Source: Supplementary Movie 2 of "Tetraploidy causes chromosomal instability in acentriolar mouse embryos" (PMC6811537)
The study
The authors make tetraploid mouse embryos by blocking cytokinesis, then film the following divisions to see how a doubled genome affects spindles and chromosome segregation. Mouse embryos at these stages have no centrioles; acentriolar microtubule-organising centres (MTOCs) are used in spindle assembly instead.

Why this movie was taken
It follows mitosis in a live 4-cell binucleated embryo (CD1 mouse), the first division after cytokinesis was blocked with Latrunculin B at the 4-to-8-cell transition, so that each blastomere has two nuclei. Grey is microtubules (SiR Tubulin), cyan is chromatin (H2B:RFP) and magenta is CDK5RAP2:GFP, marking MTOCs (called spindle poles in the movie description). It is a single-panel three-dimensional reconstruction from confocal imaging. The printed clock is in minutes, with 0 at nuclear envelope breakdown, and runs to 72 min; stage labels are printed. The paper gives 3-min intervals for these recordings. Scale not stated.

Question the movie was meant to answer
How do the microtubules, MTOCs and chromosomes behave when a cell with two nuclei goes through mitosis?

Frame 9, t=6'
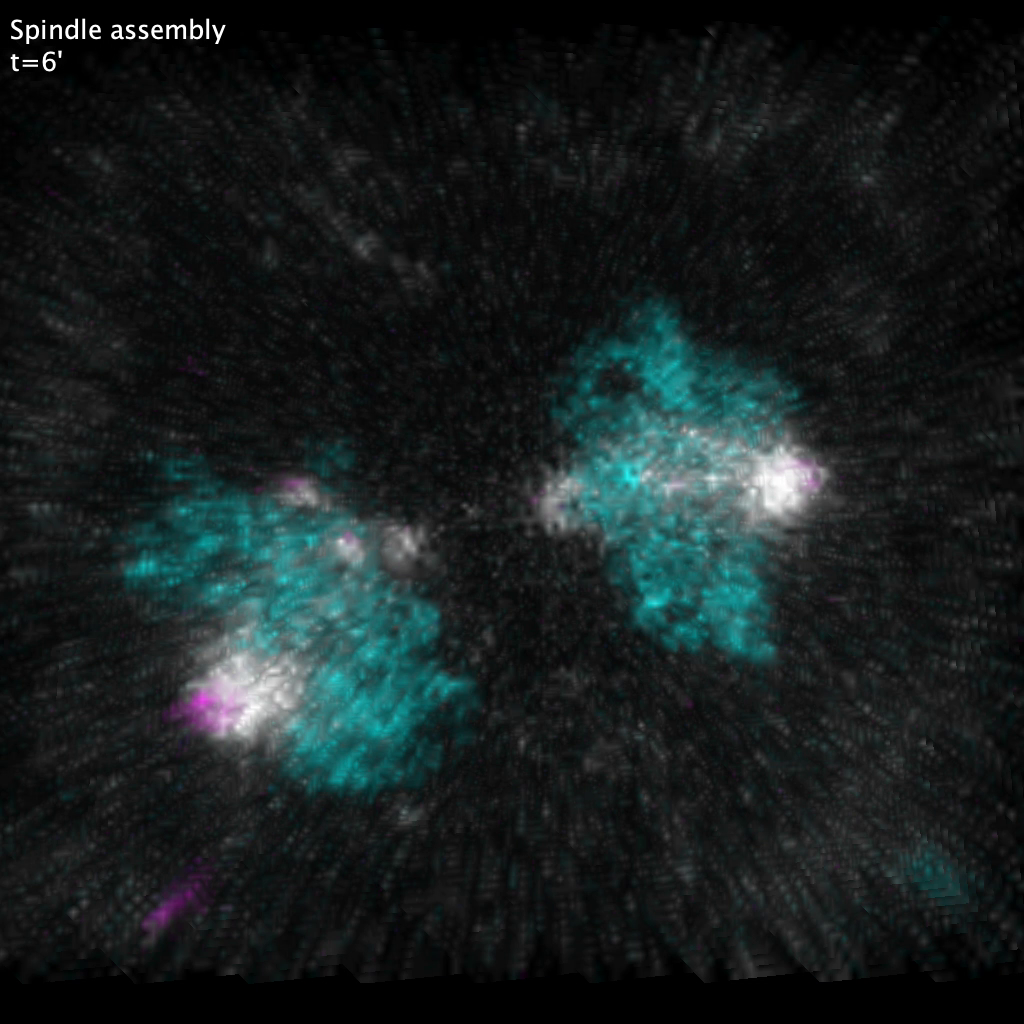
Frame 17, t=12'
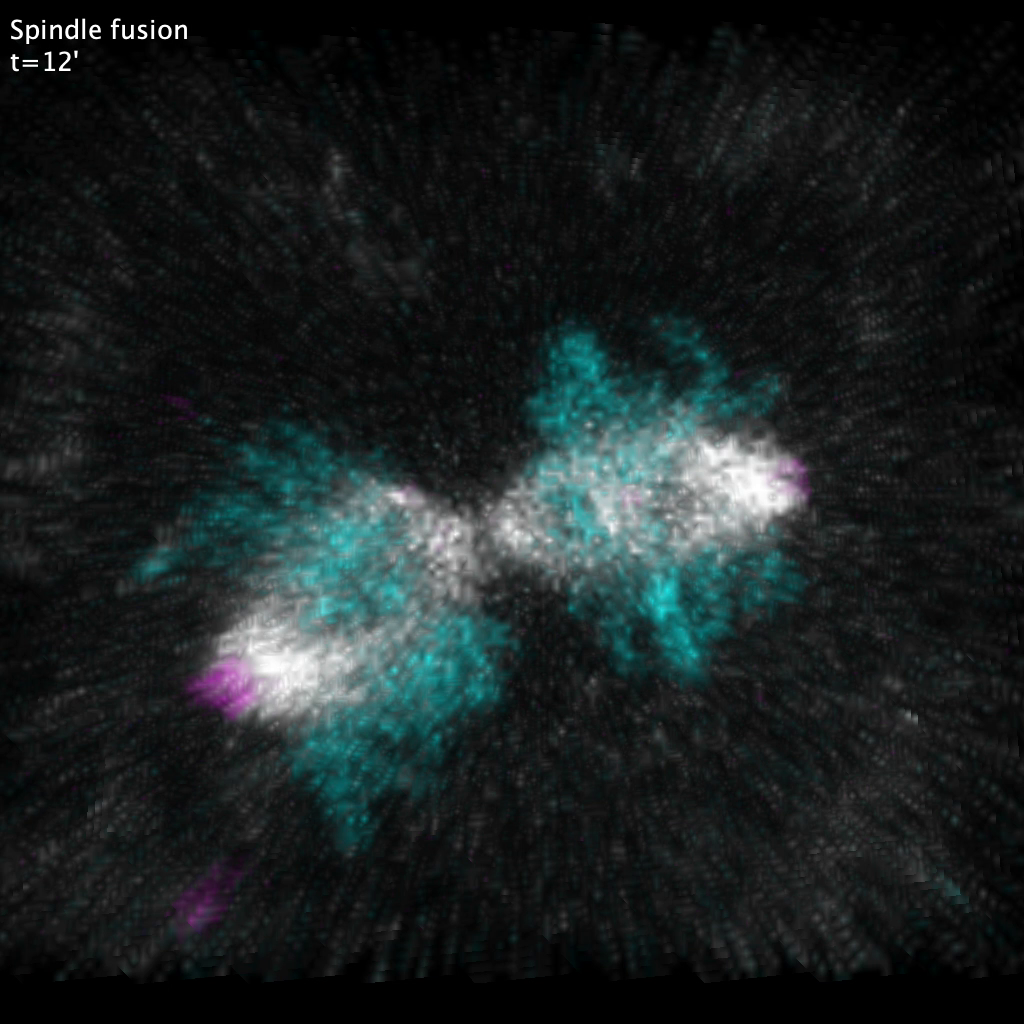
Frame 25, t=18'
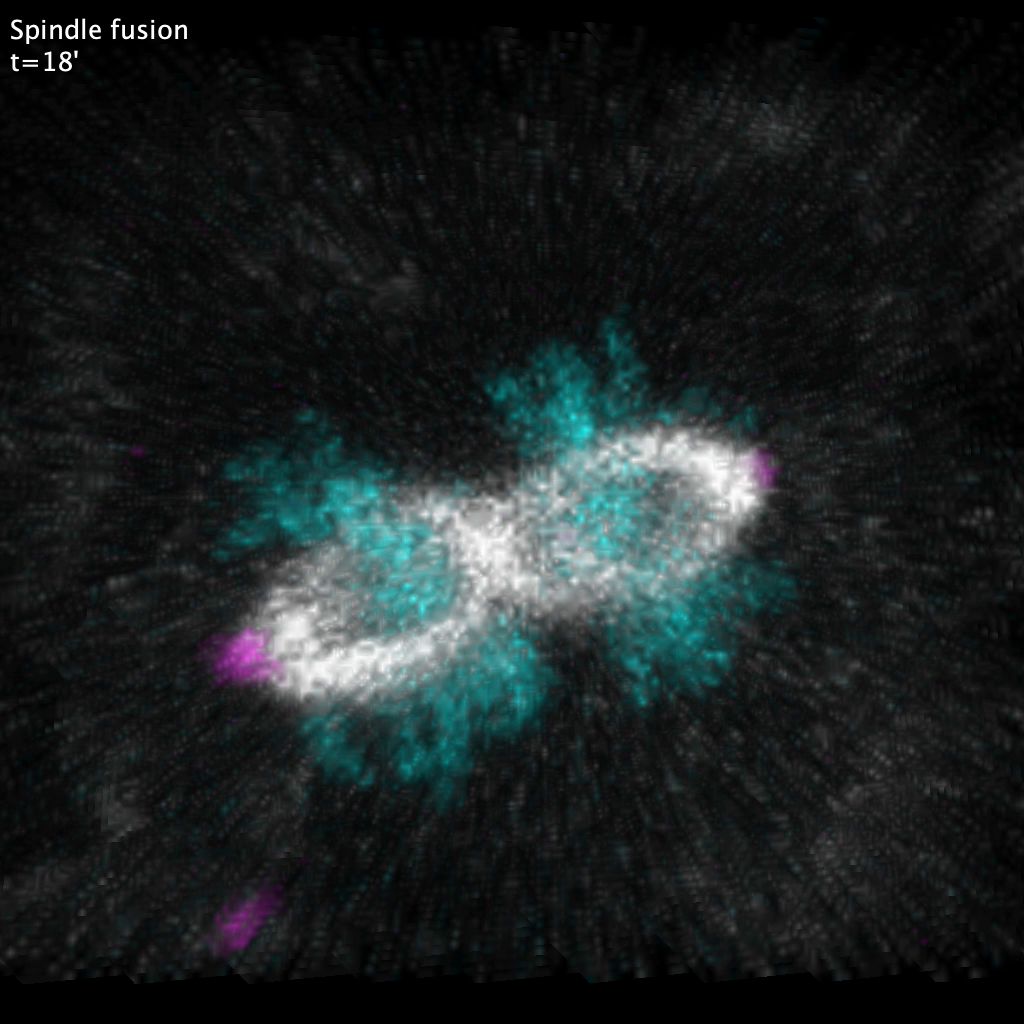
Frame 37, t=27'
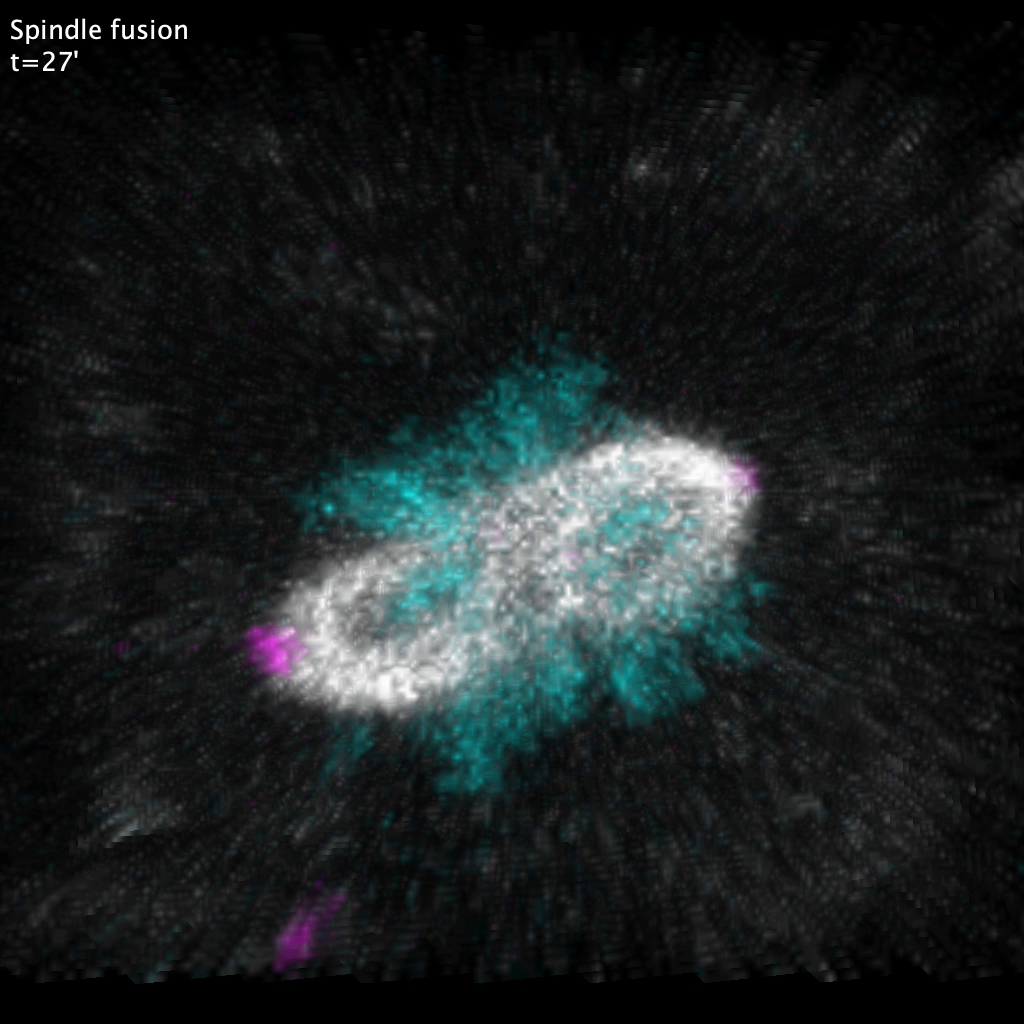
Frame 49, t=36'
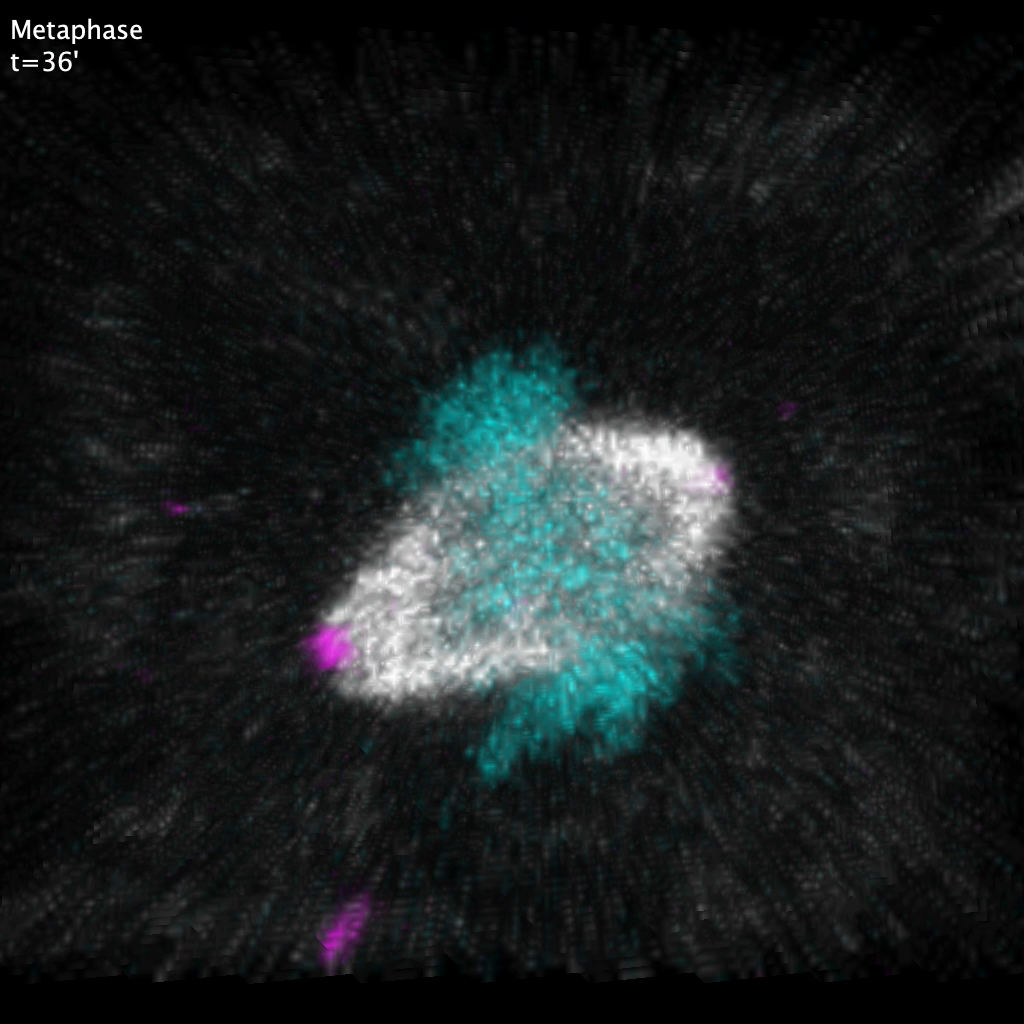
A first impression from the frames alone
Two spindle arrays fuse end to end at inner ends poor in CDK5RAP2, with no third or fourth pole. Seen: each set first builds its own array. The inner ends approach by 9', touch at 12', form a dense tubulin crossing at 15-21' and lose their identity by 27', while strong CDK5RAP2 stays at the two outer ends. Known: in animal cells with centrosomes, a doubled genome and doubled centrosomes often give multipolar spindles. Inference: inner ends with little MTOC material may be easy to dissolve, so MTOC placement at envelope breakdown could decide whether a binucleate cell becomes bipolar. MTOC scarcity may not be essential, because the study's perpendicular-fusion cell is noted to fuse with four clear clusters.

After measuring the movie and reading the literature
Two spindles fuse into one, as already reported
In a mouse embryo cell with two nuclei, two small spindles join end to end into one two-ended spindle. The source paper already reports this, and its figure shows small pole-forming clusters at the joining ends that the movie partly hides.

What cannot be tested comes first. There are no raw sections, no perturbation of MTOCs or motors, and only two binucleate movies. What makes the spindles fuse, and whether MTOC placement matters, stays untested.

What is seen. In this one cell each chromosome set builds its own spindle, with a dark gap between them until 9 min. They touch at 12 min at every cut-off tried, the waist fills, and the outer poles approach from 649 to 401 px between 9 and 39 min. When fusion ends is less certain: at 36 min the waist is as wide as the arrays at a lenient cut-off but still narrower at a strict one.

The inner ends. They are poor in CDK5RAP2 but not empty. Measured alike for all foci, the right inner end has 8-32% of its outer partner from 3 to 12 min, and the left about 3-9% from 6 to 12 min, spread over several foci. My first left value of 2% was too low. The movie shows no inner focus at 18 min, although the paper's single-channel panel of apparently the same cell marks two. So the movie exaggerates the difference, and 'no third or fourth pole' describes only the end state.

Why the inner ends are weak. The paper describes one major MTOC per nucleus and a newly made one. In this cell the major ones face outwards, so weak ends meet. The single diploid movie also has unequal ends, though its weak end is split into several foci and the whole-end difference may be only about two-fold. This is inference from layout.

Does placement decide bipolarity? Not supported. The angled cell of Movie 3 has four surfaces at envelope breakdown and five on the spindle at 51 min, grouped two and three, and still divides with two ends. Both cells are bipolar, so there is no failing case and a graded effect on speed or route is not excluded. In bovine zygotes varied centrosome allocation still gives bipolar arrays. The paper does score 18.4% of binucleate divisions as multipolar, but in the passages and figures read it does not relate them to MTOC placement.

Status in print. The source reports the fusion in its text, Fig. 2b,c, Supplementary Fig. 5 and movie description, and calls this kind of case end-on fusion and sliding in review. Figs 1 and 3 and Supplementary Fig. 6 add no MTOC data. Nothing observed is new; one untested correlation remains.

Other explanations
1. MTOC placement at breakdown decides whether a binucleate cell becomes bipolar (first reader). The needed test was not run by the paper and cannot be run here. For: 1 of 1 cell with weak inner ends becomes bipolar. Against: 1 of 1 cell with a different layout (Movie 3) also ends two-sided. It has four surfaces at 0 min, four arrowed poles at 21 min, and at 51 min five surfaces on the spindle, two at one end and three at the other. Two bipolar outcomes give no failing case, so they cannot refute a graded effect. Bovine zygotes: varied centrosome allocation still gives bipolar arrays. As deciding factor: about 7%.

2. Inner MTOC content changes only fusion speed or route. Not excluded, not tested; may coexist with the main explanation. About 15%.

3. Inner scarcity is purely a rendering effect. For: the movie loses inner foci at 18 min that Fig. 2b shows, and the inner/outer ratio falls as tubulin brightens (right array 32% to 8%). Against: Fig. 2b's single-channel panel still shows inner foci visibly weaker, and at 3 min, with little tubulin, the right inner focus is a third of its partner. As full account: about 5%; as exaggeration of the difference, likely.

4. One multipolar spindle whose poles cluster. For: the paper scores 18.4% of binucleate divisions as multipolar, and four foci exist before fusion. Against: a gap separates the two arrays until 9 min. About 5%.

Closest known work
Nearest opened: PMC6811537, the source itself. Same event, apparently same cell; nothing of the observation is left as new. It does not correlate inner MTOC amount with outcome.

Nearest independent paper opened (passages): PMC8563290, bovine zygotes. Same: two spindles form around two genomes and align so that they appear fused; in proximate/fused spindles the two centrosomes are at opposite poles in 70%, one centrosome only in 16%, both at one pole in 2%. Differs: zygotes with sperm centrosomes. It names pronuclear position and timing as main determinants, against organiser placement being decisive.

Cited by the source but not opened: Fmn2-/- oocytes, Xenopus extract spindles, mouse zygotes; searches did not return them. PMC4501430: abstract only, MTOC sorting in oocytes.

Left as new: only an untested question, whether inner MTOC amount affects fusion time or route.

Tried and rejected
Treating every frame as independent: rejected, 25 distinct time points. Channel blending rule: not settled. Inner/outer ratios with unequal circles and one near-axis focus: replaced by one segmentation for all foci, which raised the left inner value from 2% to 6-9% at 6-9 min. Single waist cut-off: repeated at three; contact time held, end of fusion did not. Movie 3 surface areas as MTOC amount: rejected, thresholded renderings. Could not run: z-section check, perturbation, many-cell correlation. PMC3413359 could not be opened.

